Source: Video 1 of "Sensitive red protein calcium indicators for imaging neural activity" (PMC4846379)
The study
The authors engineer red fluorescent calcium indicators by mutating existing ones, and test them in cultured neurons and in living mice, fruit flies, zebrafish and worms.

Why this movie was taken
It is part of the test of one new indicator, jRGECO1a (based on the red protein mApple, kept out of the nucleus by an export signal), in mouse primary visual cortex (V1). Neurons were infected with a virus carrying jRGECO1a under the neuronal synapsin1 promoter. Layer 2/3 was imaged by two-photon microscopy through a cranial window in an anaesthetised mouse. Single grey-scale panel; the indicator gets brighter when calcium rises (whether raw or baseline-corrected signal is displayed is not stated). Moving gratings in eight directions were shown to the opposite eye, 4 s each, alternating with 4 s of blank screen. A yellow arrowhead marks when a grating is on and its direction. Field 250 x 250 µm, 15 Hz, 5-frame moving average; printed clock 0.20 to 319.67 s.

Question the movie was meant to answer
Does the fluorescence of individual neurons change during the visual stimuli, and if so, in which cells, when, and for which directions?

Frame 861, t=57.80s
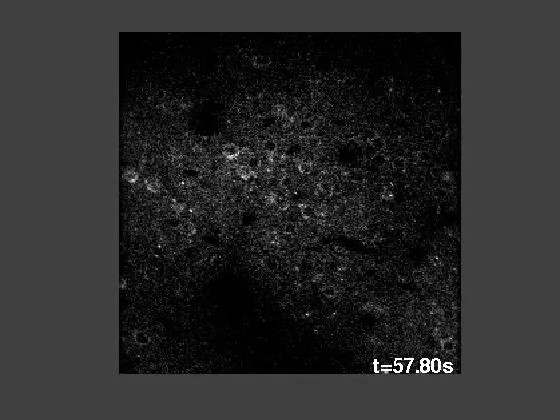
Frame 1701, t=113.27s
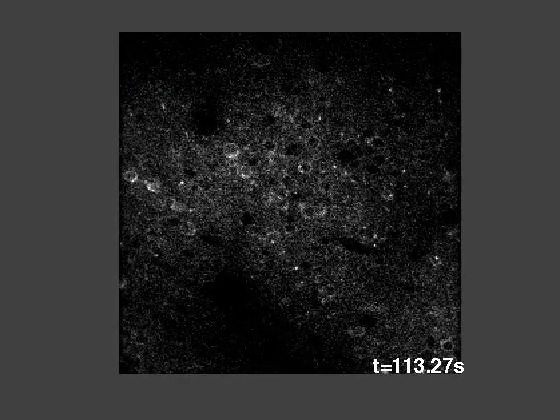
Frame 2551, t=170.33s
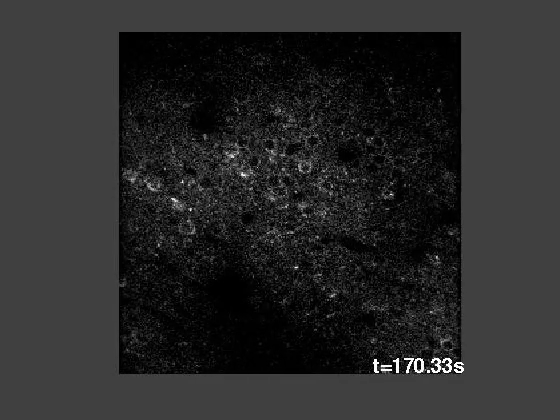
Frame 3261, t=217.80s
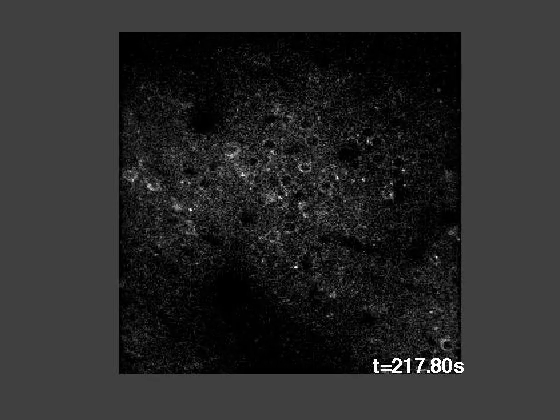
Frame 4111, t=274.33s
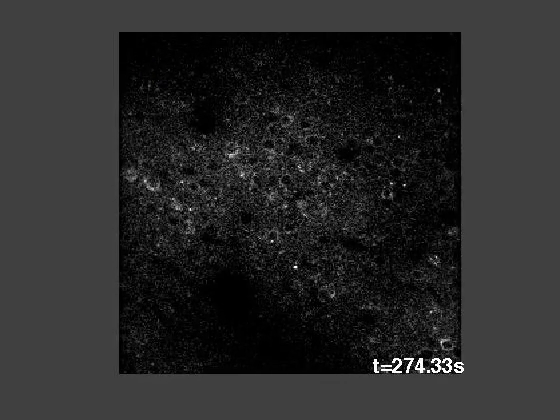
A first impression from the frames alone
A recurring scattered ensemble active on blank screens, not always at the offset delay. Seen: the lower-right soma, a ring right of centre and upper-right processes light together near 106.33 and 209 s. At 155.40 s the lower-right soma and scattered right-side processes are bright again, with a lone ring beside the upper-left vessel. That is about 3.4 s after one grating ended and 0.6 s before the next, outside the usual 0.7-2 s window. At 91.40 s the lower-right soma and an upper spot are also lit about 3.4 s after offset. Inference: offset may only raise the chance of an internally generated ensemble event (an UP-state-like burst) that gratings otherwise suppress.

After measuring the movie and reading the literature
Cells that fire after gratings disappear
In one anaesthetised mouse's visual cortex, a scattered set of cells and fibres that barely responded to moving gratings often lit up together about half a second to two seconds after a grating vanished, but only during roughly three minutes in the middle of the recording.

The first reader suspected that a scattered group lights up on blank screens, sometimes too late to be a response to the grating going off. What cannot be tested comes first: there is no electrical recording, no varied blank length and no second animal, so the trigger and mechanism remain inference.

The group is real in this field. Of 223 active spots, 27 followed a seed soma low and right of centre (two are the seed itself), against a mean of 1.3 when its trace was shifted by whole trials. They include a ring right of centre, a soma at the right and upper-right processes. Spots chosen on odd-numbered events reappeared in 57% of held-out events but 1% of blanks without one. Within the active period the seed began no event in 161 grating frames and 20 in 184 blank frames. A few other members had some grating activity.

The two late sightings are not separate events. At 91.40 s the event had begun half a second after offset and was fading. At 155.40 s the seed had peaked 1.6 s after offset and slower members were still bright; the lone ring did fire late but is not a dependable member. Overall 14 of 21 seed onsets came 0.5 to 1.1 s after offset. Some onsets came 2 to 4 s after offset, so timing is preferred, not fixed.

Does offset trigger the events, or merely permit them? Among blanks still waiting for an event, onsets were likelier early than late for the seed (14/34 against 2/33, p 0.0007) and the ring (p 0.008), but the seed's contrast weakens at stricter thresholds and one process does not show it (p 0.14). Triggering is favoured, release not excluded. Events followed all eight directions, though two or three blanks per direction give little power.

The notable feature is the time course: 10 of 10 blanks from 80 to 155 s, 17 of 23 between about 64 and 242 s, and one marginal event in the other 16. Some members had a weak event near 11 s. Grating responses continue throughout. Focus drift may affect the seed, whose outline is invisible early, but the ring and a process stay visible. Surrounding neuropil rises with event size in every quadrant, as an UP-state-like event would predict, without proving one.

The passages and figures I opened do not report it; the analysis counts only grating-responsive cells, and Figure 3 shows only those. The nearest opened paper describes delayed V1 reactivation after flashed gratings in awake mice, orientation-selective and in nearly all cells. What remains new is a subset, barely driven by gratings, following their offset for minutes under anaesthesia: one case, of a known kind.

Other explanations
1. Internally generated events released when gratings stop (first reader), about 25%. For: intermittent, field-wide, 6 of 23 blanks skipped, some late onsets, D's timing (p 0.14). Against: A's and B's first-onset hazard peaks early then falls (p 0.0007, 0.008). Release with a build-up delay and a refractory period is not excluded. 0 of 161 grating frames with an A onset fits either account.
2. Free-running slow rhythm matching the 8 s trial, about 5%. For: 10 consecutive 8 s cycles. Against: phase returns after skipped blanks (20-21, 25, 27, 29).
3. Focus drift, about 5% for the whole effect. For: A's ring is not visible at 0-64 s and fades by 256 s. Late-blank images fall to 0.92-0.94 correlation at both ends of the recording. Against: B and D remain visible throughout yet are event-active almost only mid-recording. It may shape A's apparent start and end.
4. Ordinary OFF or suppressed-by-contrast cells, a partial account of perhaps 15% (overlaps the others). For: blank-only. Against: transient, delayed, and absent in A for most blanks outside the active period.
5. One neuron's arbor: several separate somata, about 180 um spread and varying participation argue against it for the whole set; some processes may share a cell.
6. Neuropil-subtraction artefact: soma A's uncorrected signal shows the post-offset peak; other members were not checked uncorrected.

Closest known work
Nearest opened: PMC4537103 (passages), Funayama 2015: in awake mouse V1 a flashed grating gives a delayed reactivation lasting about 2 s. Same: delayed V1 activity after a grating. Differs: awake, brief flash, orientation-selective, in virtually all V1 neurons; here anaesthetised, 4 s drifting gratings, a subset that barely responds to the gratings, confined to about three minutes. What is left as new is that combination.
PMC4338011 (opened, passages): isoflurane raises spontaneous correlations in mouse V1 and visual stimulation lowers them; no recurring offset-locked group in the passages read.
PMC3504086 (opened, passages): sensory-evoked bursts in V1 under deep isoflurane; the late visual component was not coupled to offset.
PMC11015011 (opened, passages): 'offsemble' cells inactivated by stimuli; stimulus-selective, awake.
PMC7591255 (opened, passages): suppressed-by-contrast cells in mouse V1.
PMC8376248 (abstract opening only): recurring ensembles in spontaneous and evoked V1 activity.

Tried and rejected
Separate 3.4 s events: rejected (tails or slow members of events already under way, plus one unreliable cell). Bleaching: field mean falls only from 27.9 to 25.6 by cycle and neuropil grating responses continue. Size of the preceding grating response does not predict events (r 0.07). Lateral motion: at most 0.6 px. The first reader's overview frames were about 9.13 s apart, seven to a 64 s stimulus cycle, so they revisited nearly the same stimulus phases. My earlier flat-rate test alone could not separate offset triggering from a fast release, so I added the first-onset hazard test: clear for A and B, weaker at stricter thresholds, not significant for D. I also corrected an earlier count: 21, not 19, of 21 onsets are in blank frames. Nine other blank-preferring spots exist outside the group, so it is not the only blank activity.

